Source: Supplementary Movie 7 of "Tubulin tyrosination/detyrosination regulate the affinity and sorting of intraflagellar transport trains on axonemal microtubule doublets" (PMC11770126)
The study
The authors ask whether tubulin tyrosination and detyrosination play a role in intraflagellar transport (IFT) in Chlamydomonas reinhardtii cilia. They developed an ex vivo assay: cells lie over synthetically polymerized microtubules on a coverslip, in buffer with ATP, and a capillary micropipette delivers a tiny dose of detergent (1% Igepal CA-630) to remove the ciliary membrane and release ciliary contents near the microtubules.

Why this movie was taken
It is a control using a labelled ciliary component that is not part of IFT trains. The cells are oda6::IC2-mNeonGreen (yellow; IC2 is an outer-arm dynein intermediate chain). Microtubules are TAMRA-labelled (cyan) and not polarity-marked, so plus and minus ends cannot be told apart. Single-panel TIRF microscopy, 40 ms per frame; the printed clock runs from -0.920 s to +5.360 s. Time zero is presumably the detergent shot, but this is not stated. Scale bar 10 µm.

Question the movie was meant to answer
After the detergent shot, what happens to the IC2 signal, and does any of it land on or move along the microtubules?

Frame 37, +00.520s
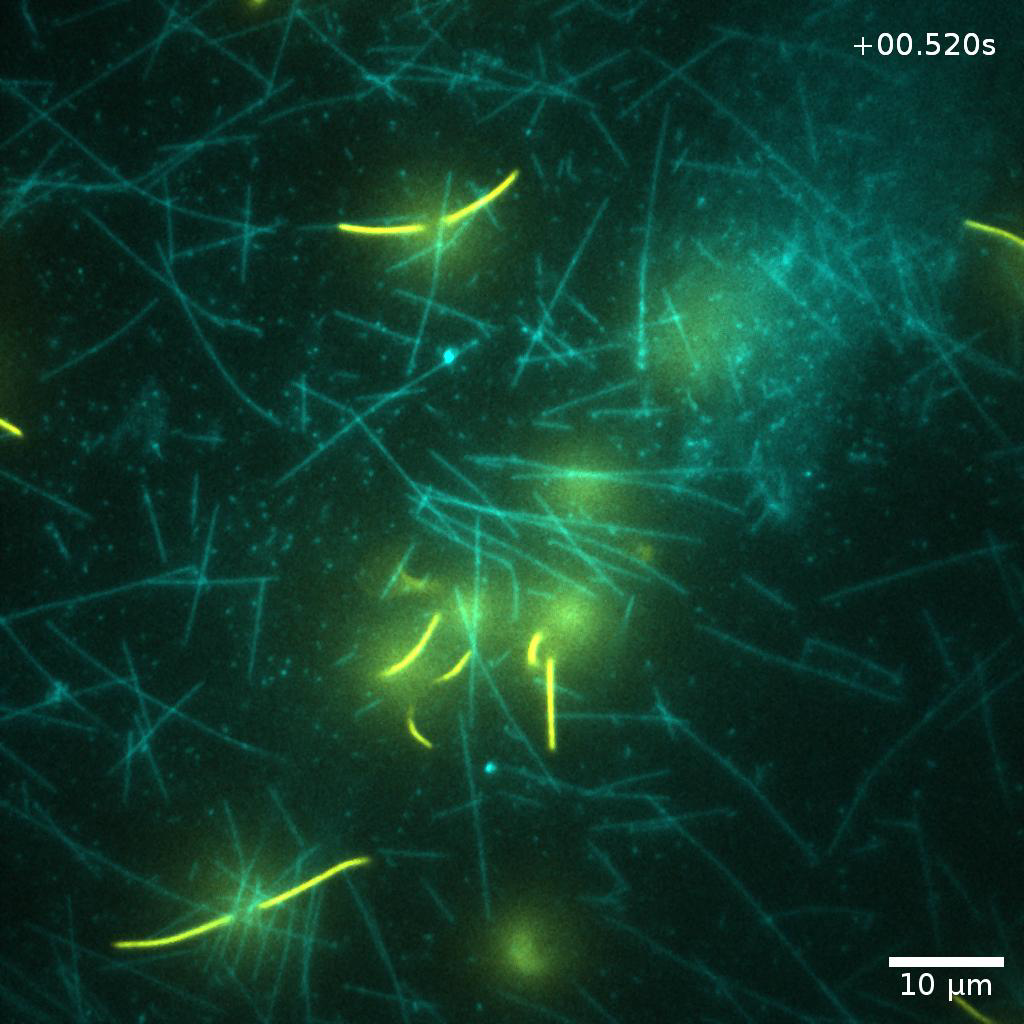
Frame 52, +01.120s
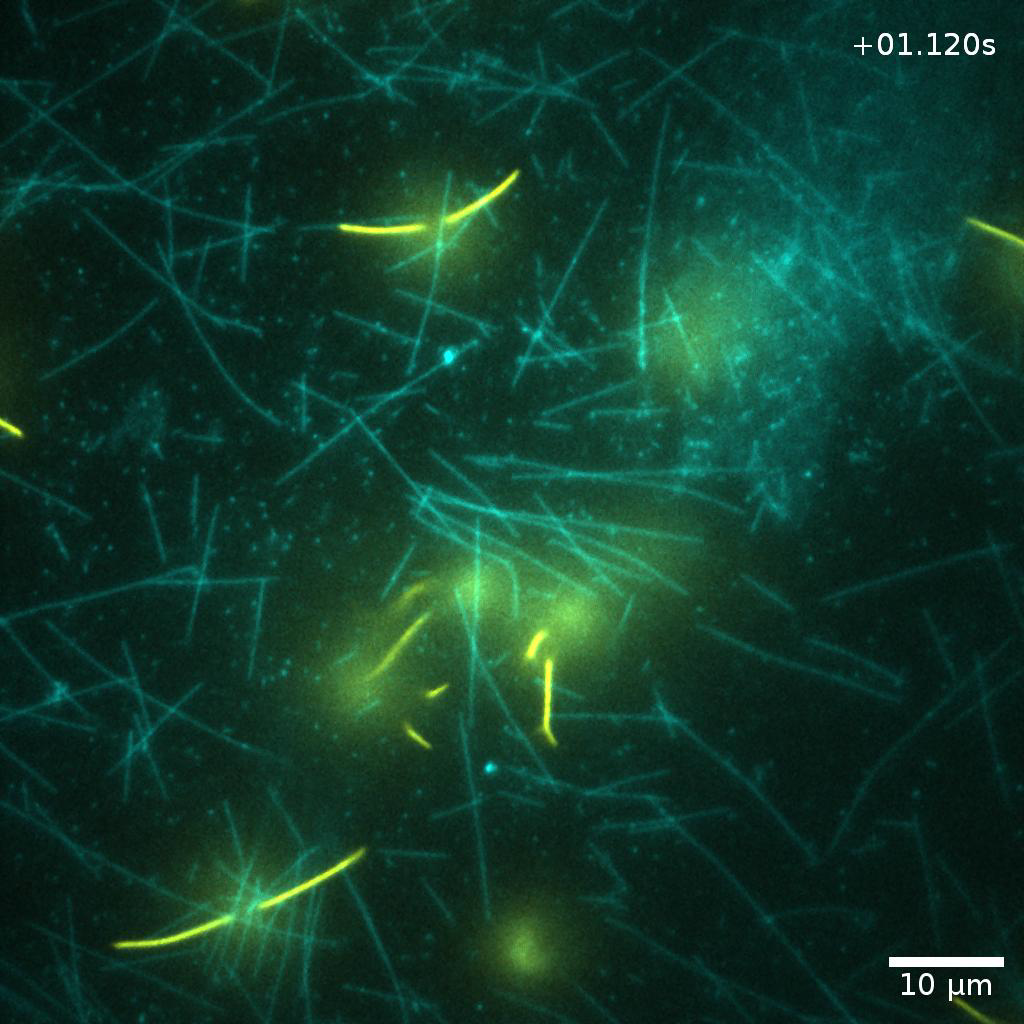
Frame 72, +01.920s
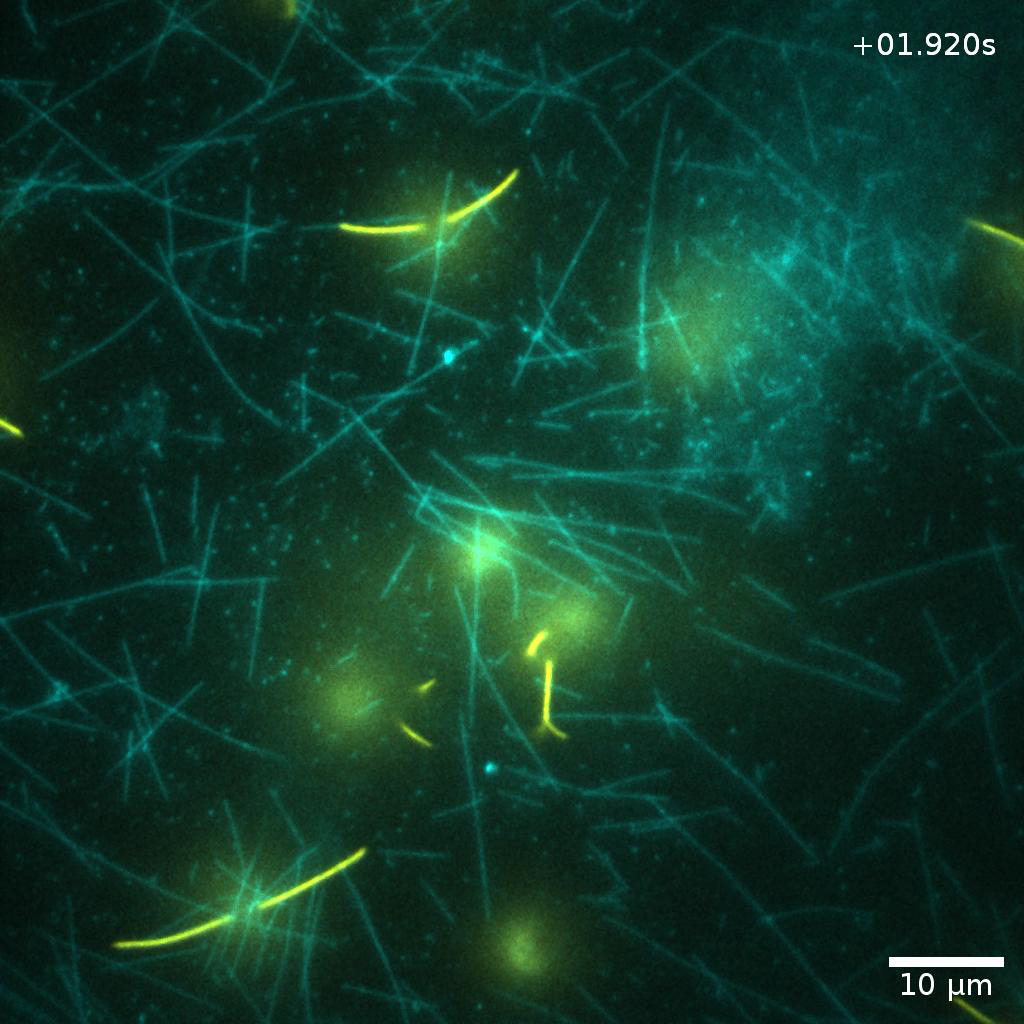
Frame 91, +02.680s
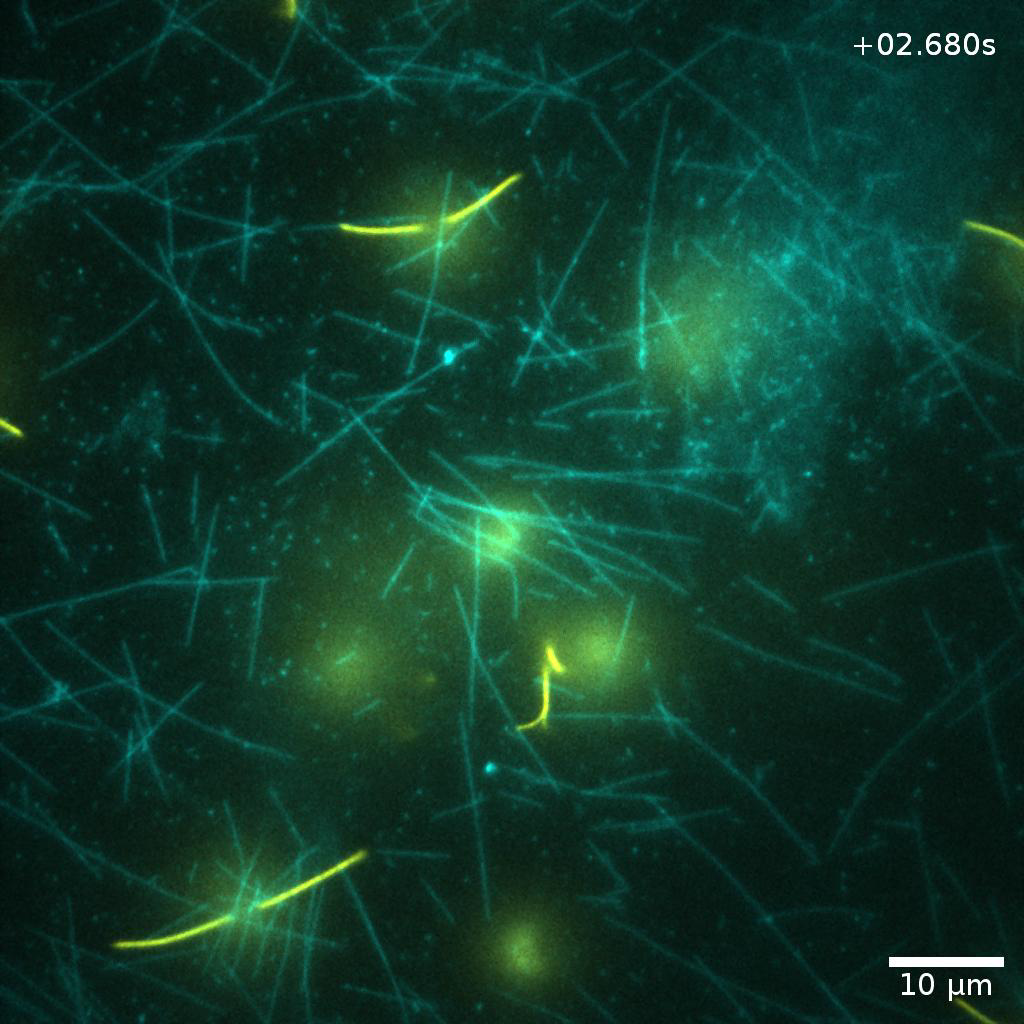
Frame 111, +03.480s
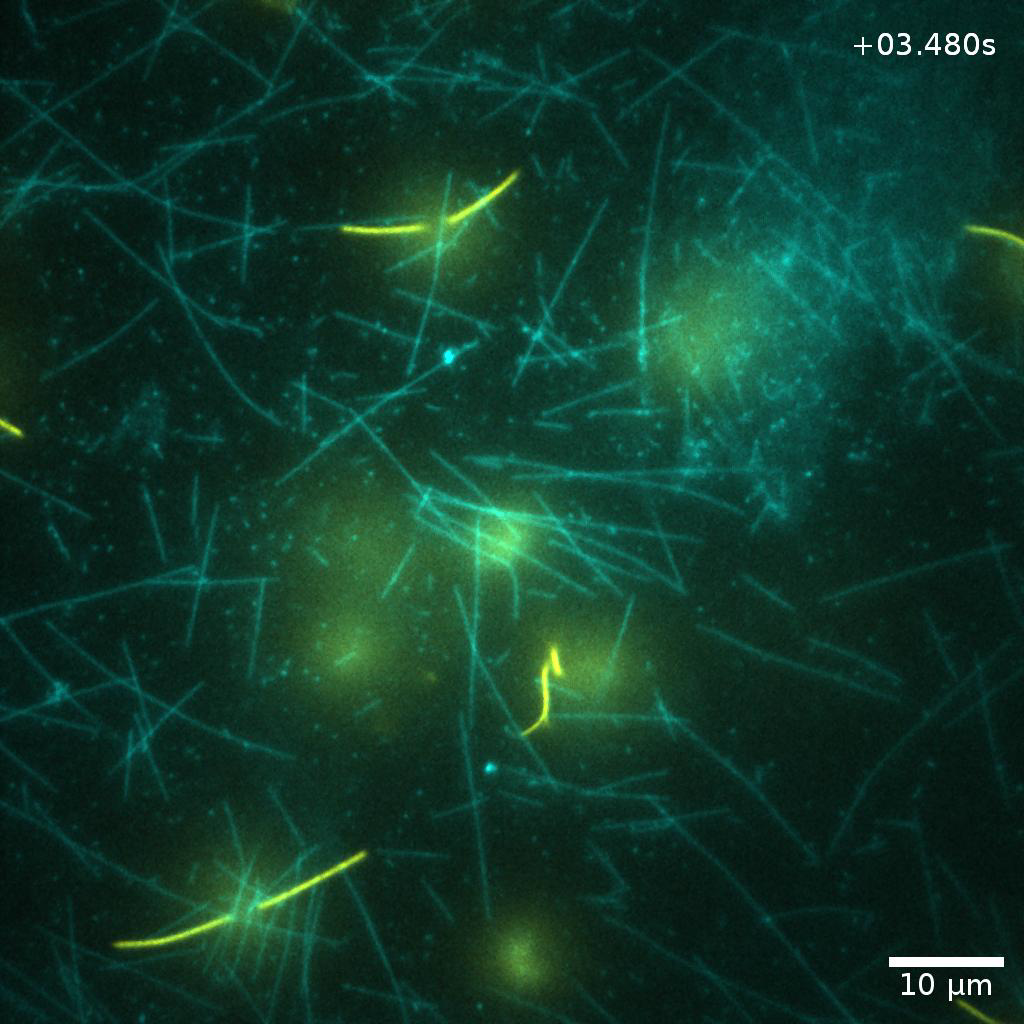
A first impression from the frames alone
The axoneme tip frays into two bundles that share the outer-arm label about equally. Frames: the straight cilium kinks at its tip from about +1.0 s, shows a fork by about +1.3 s, and near +2.2 s has two sharp branches, each with roughly half the shaft's IC2 by the notes' estimate. Knowledge: dyneins slide doublets apart when the links restraining them weaken, usually after protease or other treatment. Inference: brief detergent in ATP may be enough to split a Chlamydomonas axoneme lengthwise into two groups of doublets that keep their outer arms. A near-equal split suggests a preferred cleavage plane rather than loss of single doublets. This is a structural outcome the control was not designed to look for.

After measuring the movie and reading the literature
A cilium tip splits into two similar halves
In one algal cilium, about one second after a detergent shot, the tip opened into two outward-curling strands that each carried a little under half of the motor-protein label, most simply because its inner microtubules parted into two groups.

A cilium is built on nine paired microtubules, the doublets, held in a ring. This control movie labels outer-arm dynein and was used only to show that non-IFT material does not land on coverslip microtubules. One of about six treated cilium segments also changes structure; the cause was not tested, since there is no ATP-free control and no repeat.

Until +0.80 s this cilium is a straight line. Its tip then broadens and bends right, while a blurred second arm appears on the left. In half a second the junction moves about 1.9 um towards the base, then almost stops. At +2.16 to +2.24 s both arms are sharp and curl away from each other. The right arm then leaves focus; the left persists.

At frame 79 the arms carry 0.40 and 0.41 of the shaft label by one measure, 0.48 and 0.41 by another. In most other frames they look unequal and sum to less than the shaft. I ascribe this to TIRF depth, because the left arm gains signal as it sharpens, but the near-equal split rests on about three frames. It cannot show a preferred cleavage plane.

The serious rival is that the shaft is two cilia lying together, since the sister swings beside it just after the shot. Measured against untreated cilia in the same frames, however, the shaft stays at 1.2-1.3 before and after that swing, becomes narrower, and equals the sister's single stub. One axoneme parting into two doublet groups is the best reading. Dynein sliding in 1 mM ATP is plausible, as is recoil, flow or adhesion.

The only other testable movie gave no case: a Y shape there is two crossing cilia, and most cilia vanish too fast for a firm negative. Membrane and IFT movies cannot test it.

I found no mention in the passages, figures and supplements examined; Fig 2 draws the axoneme intact. The nearest paper opened reports that elastase-treated sea urchin axonemes separate into doublet groups in ATP and calcium, and theory expects the two sides to bend oppositely when links fail. From memory, split Chlamydomonas axonemes are also known. What is left is one live example after detergent without added protease: real, mostly ordinary, and a caution that at least one demembranated axoneme in this assay came apart within about a second.

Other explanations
Two overlapping cilia unzipping (about 5%). For: the sister cilium swings down beside this one at frames 31-34, and only a short stub of it is visible afterwards; two cilia would also give half-strength arms. Against: shaft/untreated ratio unchanged at 1.2-1.3, narrower width, and shaft equal to the single sister stub. Saturation before the shot weakens but does not reverse this. This was the first reader's own refutation test and it came out for the split.
Loss of one or two doublets (about 4%). For: arms look unequal in most frames. Against: each arm reaches at least 0.40 when sharp.
Shed membrane or other strand (about 3%). Against: IC2 is axonemal and the left arm keeps its label for over 3 s.
Blur or compression artefact (under 1%). Against: both arms sharp in consecutive frames.
As driver only, not structure: passive recoil, flow or adhesion (about 40%). The left arm ends near a coverslip microtubule, so adhesion is possible.

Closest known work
PMC10310797 (opened), nearest: elastase-digested sea urchin axonemes separate into several groups or bundles of doublets at high ATP and Ca2+, attributed to dyneins on both sides of the central pair; bundles of 3-6 doublets keep dynein. Same: splitting into dynein-bearing doublet groups in ATP. Different: sea urchin, elastase, isolated fragments.
PMC9592896 (opened): protease removal of constraints lets doublets slide; links keep the two sides bending together; cites Satir and Matsuoka 1989 on splitting the ciliary axoneme. Theory.
PMC7215579 (opened): cites the same 1989 paper; only its reference list was returned.
PMC4749303 (abstract only): detergent-treated bull sperm extrude doublet fibres in ATP.
From memory, not opened: Aoyama and Kamiya 2005 and Mukundan et al. 2014, on split or partly disintegrated Chlamydomonas axonemes. One identifier tried was not in the open collection.
Left as new: one example in a Chlamydomonas axoneme after a local detergent shot, without added protease, seen live by its outer-arm label.

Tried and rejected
Two superposed cilia: same-frame ratios to untreated cilia and to the sister stub, rejected. Bleaching: accounts for the shaft decline. Unequal arms in frames 56-76: attributed to focus, because the left arm gains label as it sharpens. Forks in the other treated cilia of Movie 7: none convincing. Y shape in Movie 6: crossing cilia. Searches 25-27 and 32-34 did not return the two remembered Chlamydomonas papers.

